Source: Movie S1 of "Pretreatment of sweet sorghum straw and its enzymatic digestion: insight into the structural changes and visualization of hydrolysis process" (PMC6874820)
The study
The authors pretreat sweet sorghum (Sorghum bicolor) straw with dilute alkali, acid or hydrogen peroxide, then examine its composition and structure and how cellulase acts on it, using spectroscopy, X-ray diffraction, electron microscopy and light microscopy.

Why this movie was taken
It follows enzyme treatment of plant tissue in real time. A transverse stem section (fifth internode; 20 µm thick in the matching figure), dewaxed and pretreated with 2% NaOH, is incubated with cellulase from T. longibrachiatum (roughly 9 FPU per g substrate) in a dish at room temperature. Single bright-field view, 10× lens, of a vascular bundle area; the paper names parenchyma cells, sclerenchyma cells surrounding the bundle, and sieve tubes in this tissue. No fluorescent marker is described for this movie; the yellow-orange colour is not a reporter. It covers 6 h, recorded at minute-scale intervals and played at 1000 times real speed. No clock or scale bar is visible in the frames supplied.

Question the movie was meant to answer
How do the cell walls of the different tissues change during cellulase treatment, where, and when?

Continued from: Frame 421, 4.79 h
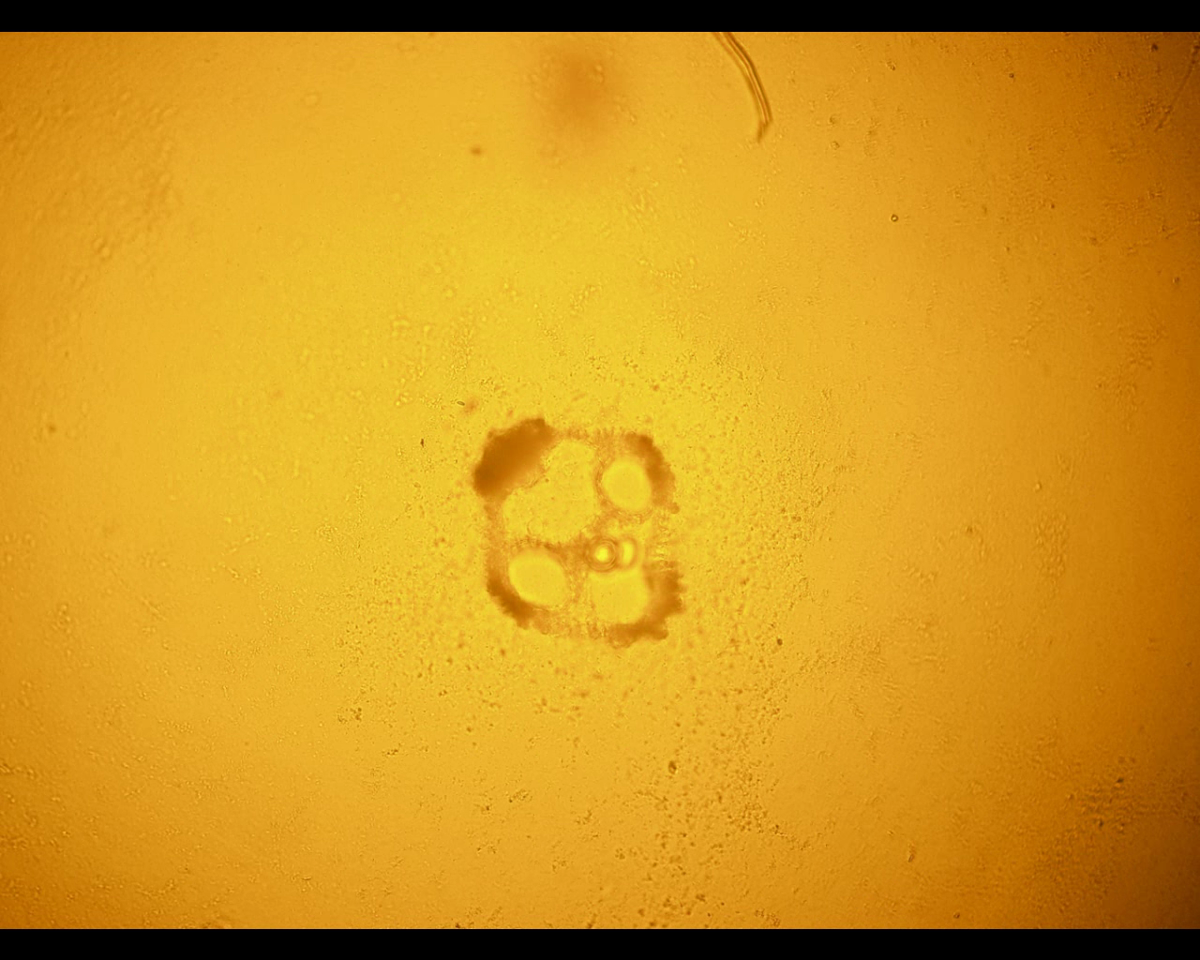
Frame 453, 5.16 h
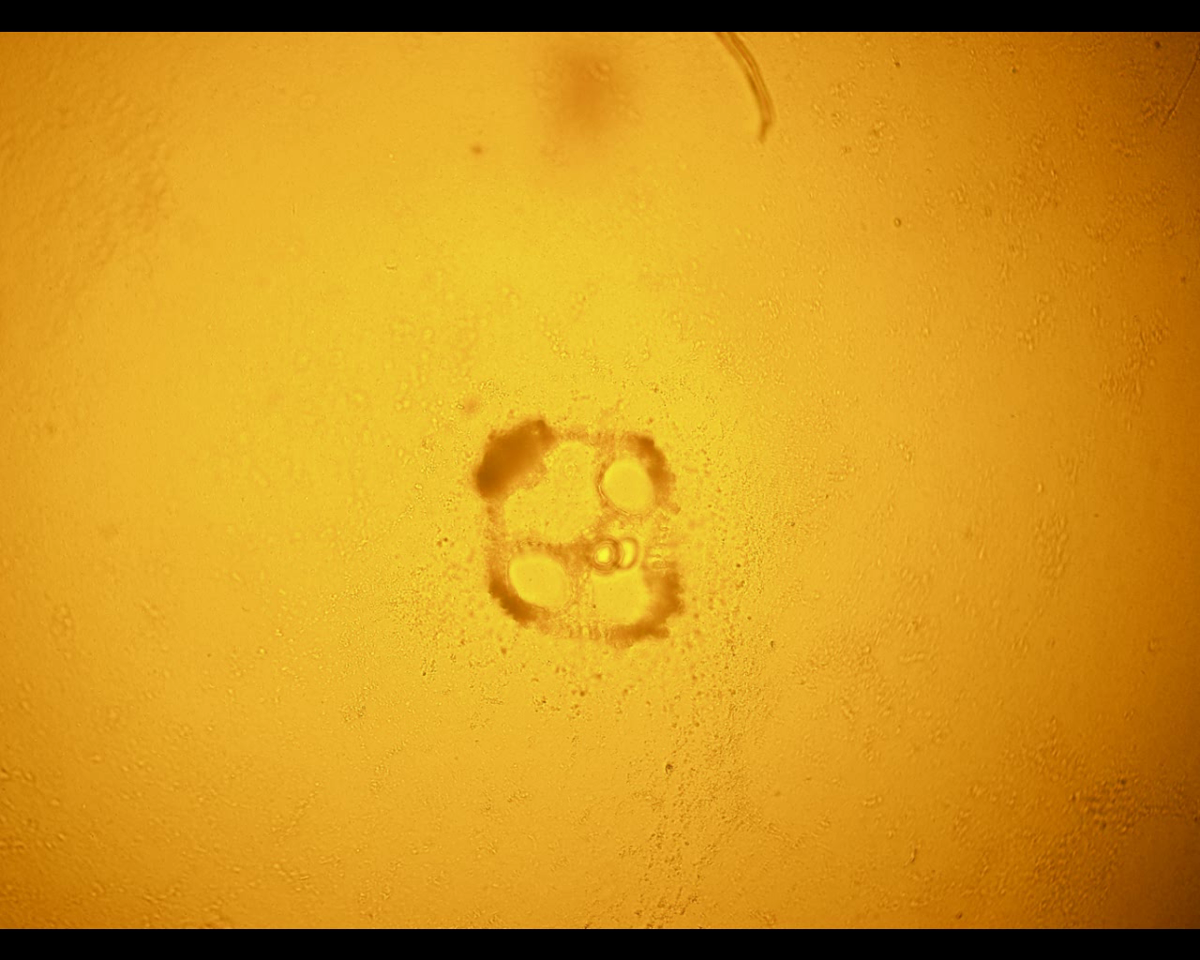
The bundle holds its new state: between 4.79 and about 5.0 h, the two views this stretch contains, the phloem cap, the darker sheath beside the vessels, both metaxylem vessels and the ringed protoxylem elements keep their shape and spacing. The dark sheath area does not shrink. That spans only a quarter of an hour, so it shows a pause, not proven resistance. Lignin in these walls probably hinders access to their cellulose; in vitro, lignin blocks cellulase binding and slows its movement along cellulose (PMC10799419). Accumulating cellobiose may also slow the enzyme.

The sieve-tube area stays almost empty even as one metaxylem rim sharpens, which strengthens the case that the phloem walls were really lost. No parenchyma outline returns either.

The sheath's ragged, striated stretches do not spread. Its abrupt change by 4.79 h therefore looks less like an advancing wave of digestion and more like mechanical settling, fibres tipping, air clearing or a focal change, probably in walls already weakened by enzyme.

Grains around the bundle soften between these views without obvious streaming. Wall debris may be dissolving, but refocusing could do the same.

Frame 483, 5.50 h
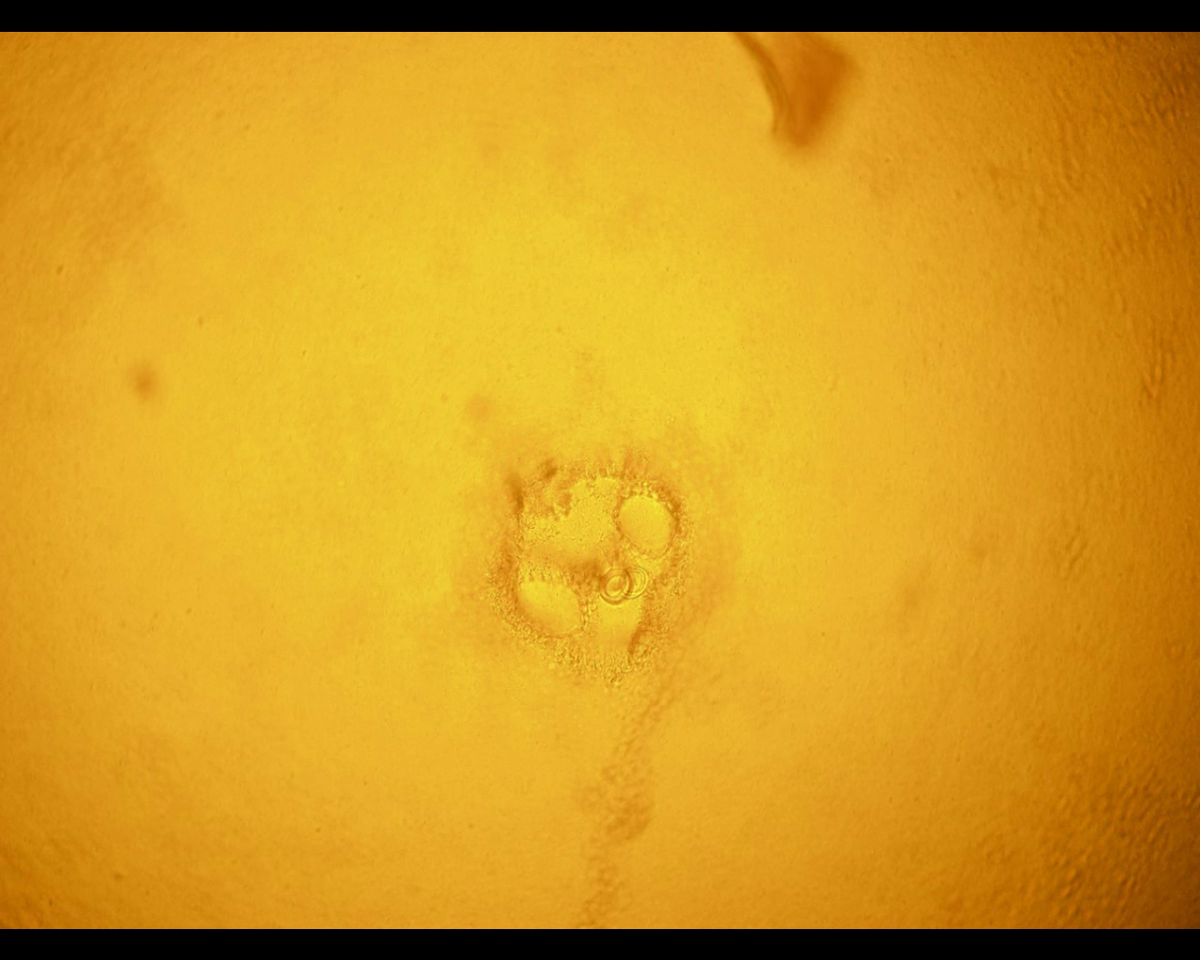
The sclerenchyma sheath is now breaking down, after its brief pause. The loss shows in two steps, seen in views about 17 minutes apart. By 5.20 h the phloem cap and the patch near the protoxylem pole have shrunk and the dark area has fallen to less than half of what it was at 5.0 h; by 5.50 h only scraps of the cap and a thin strip remain. Nothing in between was recorded, so the loss may have been gradual or sudden. The first step comes with a clear focal change. At the second the vessel rims stay about equally sharp, making real loss of light-scattering wall more likely.

Cellulase has probably worked into the fibres along surfaces where alkali removed lignin, loosening their wall layers. The frayed, granular margin fits fragmentation, though fibres may be peeling away, or trapped air clearing from their lumens, rather than fully dissolving.

Both metaxylem vessels keep their rims, and the ringed protoxylem persists, probably because more lignin shields their cellulose. The bundle shifts, turns by roughly 8° and brings its two vessels slightly closer, moving mostly as one piece, so xylem and remnants still hold together although the surrounding parenchyma probably no longer anchors them.

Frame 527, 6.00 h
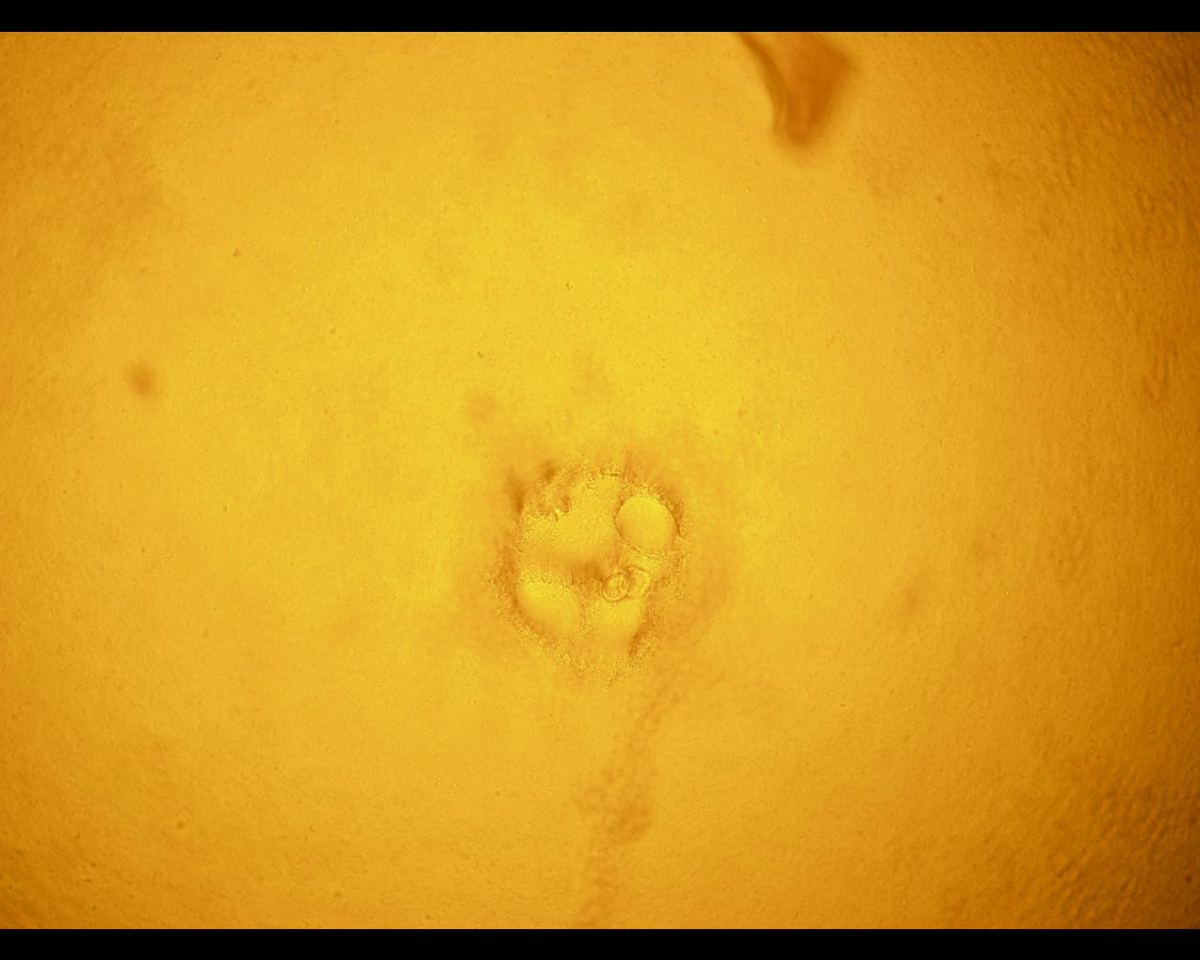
The xylem skeleton is what remains, and little more is lost in the last view. Both metaxylem vessels, the ringed protoxylem elements and the cavity beside them keep their shape and spacing, and even the last scraps of the phloem cap and the strip near the protoxylem pole persist from 5.50 to about 5.9 h. The sclerenchyma loss I described at 5.50 h has therefore not visibly continued, but so little dark sheath is left that further loss would be hard to see. This rests on two views some 24 minutes apart, so it suggests a slowdown rather than proving that digestion has stopped.

In the later view the frayed margin and the granular trail beyond the protoxylem pole soften, but one vessel rim sharpens as the ringed elements blur, so this is mainly refocusing.

What remains is probably the most lignified wall. In sugarcane, a close relative, vessel walls carry the most lignin, then fibres, then parenchyma (PMC3068087), the reverse of the order in which these tissues were lost. Accumulated cellobiose could add to the slowdown. Overall, the visible order was outer parenchyma, inner parenchyma with the phloem close behind, then much of the sheath, with xylem lasting longest. Wall thickness and residual lignin may set that timing, though bright field cannot measure lignin or sugar release.

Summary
Cellulase cuts the glucan chains of dead, alkali-treated walls, and this section loses its tissues in an overlapping sequence. Through about 1.3 h no cell opens. Early paling of the parenchyma largely reversed with focus toward the protoxylem, but not in the outer cells of the phloem-side flank, which stay about a quarter paler at 1.2 h. From then on the parenchyma thins without recovering, outer cells first: they reach half their early contrast at about 1.5 h on the phloem-side flank and 2.4 h on the other, while cells beside the bundle take until about 3.2–3.7 h. As walls thin, the outer tissue draws 5–6% closer to the bundle by 4.2 h, while the metaxylem vessels keep their spacing, and cell corners round off without visible collapse. The phloem mesh fades from about 3.2 h. By 4.69 h the last faint parenchyma outlines and nearly all the phloem mesh are gone from view. The sclerenchyma sheath, notched from about 4.2 h, pales abruptly by 4.79 h and is down to scraps by 5.50 h. Both metaxylem vessels and the ringed protoxylem elements persist to the last view, at about 5.9 h. Wall thickness and residual lignin probably set this order, although neither was measured.

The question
The movie answers where and in what order clearly, but when and how only partly. Visible walls fade first in outer parenchyma (from about 1–1.3 h, mostly gone by 3.7 h; compare 0.64 with 2.83 h), then in parenchyma around the bundle (thinning from about 1.3 h, fastest from 3.2 to 4.6 h). The phloem, including the sieve tubes, fades from about 3.2 h, still shows a thin, pale net at 4.63 h and is almost featureless by 4.79 h. The sheath goes mainly in steps by 4.79, 5.20 and 5.49 h, leaving xylem. The movie is a series of still views 3–24 minutes apart, so late steps cannot be timed more finely and apparent pauses within one view mean nothing. Focus changes at 4.68 and 5.20 h make the last phloem, parenchyma and sheath timings less secure. Bright field cannot separate dissolved walls from transparent remnants, and without an enzyme-free control, alkali swelling or detachment cannot be fully excluded.

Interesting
1. Parenchyma fades from the outside toward the bundle, and sooner on one flank. Inner walls may be denser or more lignified, or enzyme may reach outer cells sooner. The order is fairly certain, its cause is not. In sugarcane, lignin is highest in vessels, then fibres, then parenchyma (PMC3068087), which fits the order between tissues. Lignin staining before digestion and labelled cellulase during it would separate these.

2. The sheath looks darker and more solid by 0.98 h than at the start, then pales abruptly within minutes of the last parenchyma outlines vanishing. Swollen or tilted fibres may scatter more light, and lost parenchyma support may let them shift. Focus or trapped air could contribute, so confidence is low. Test with z-stacks, degassed sections and an enzyme-free control.

3. Parenchyma fades while shrinking toward the bundle, its cells still joined. Thinner walls, or release of alkali swelling, may draw the sheet in, while middle lamellae and residual hemicellulose hold a hydrated ghost network. Confidence is good for the shrinkage, low for its cause and for the ghosts. Test with cellulose and pectin probes, polarised light, an enzyme-free control, and added pectinase or xylanase.

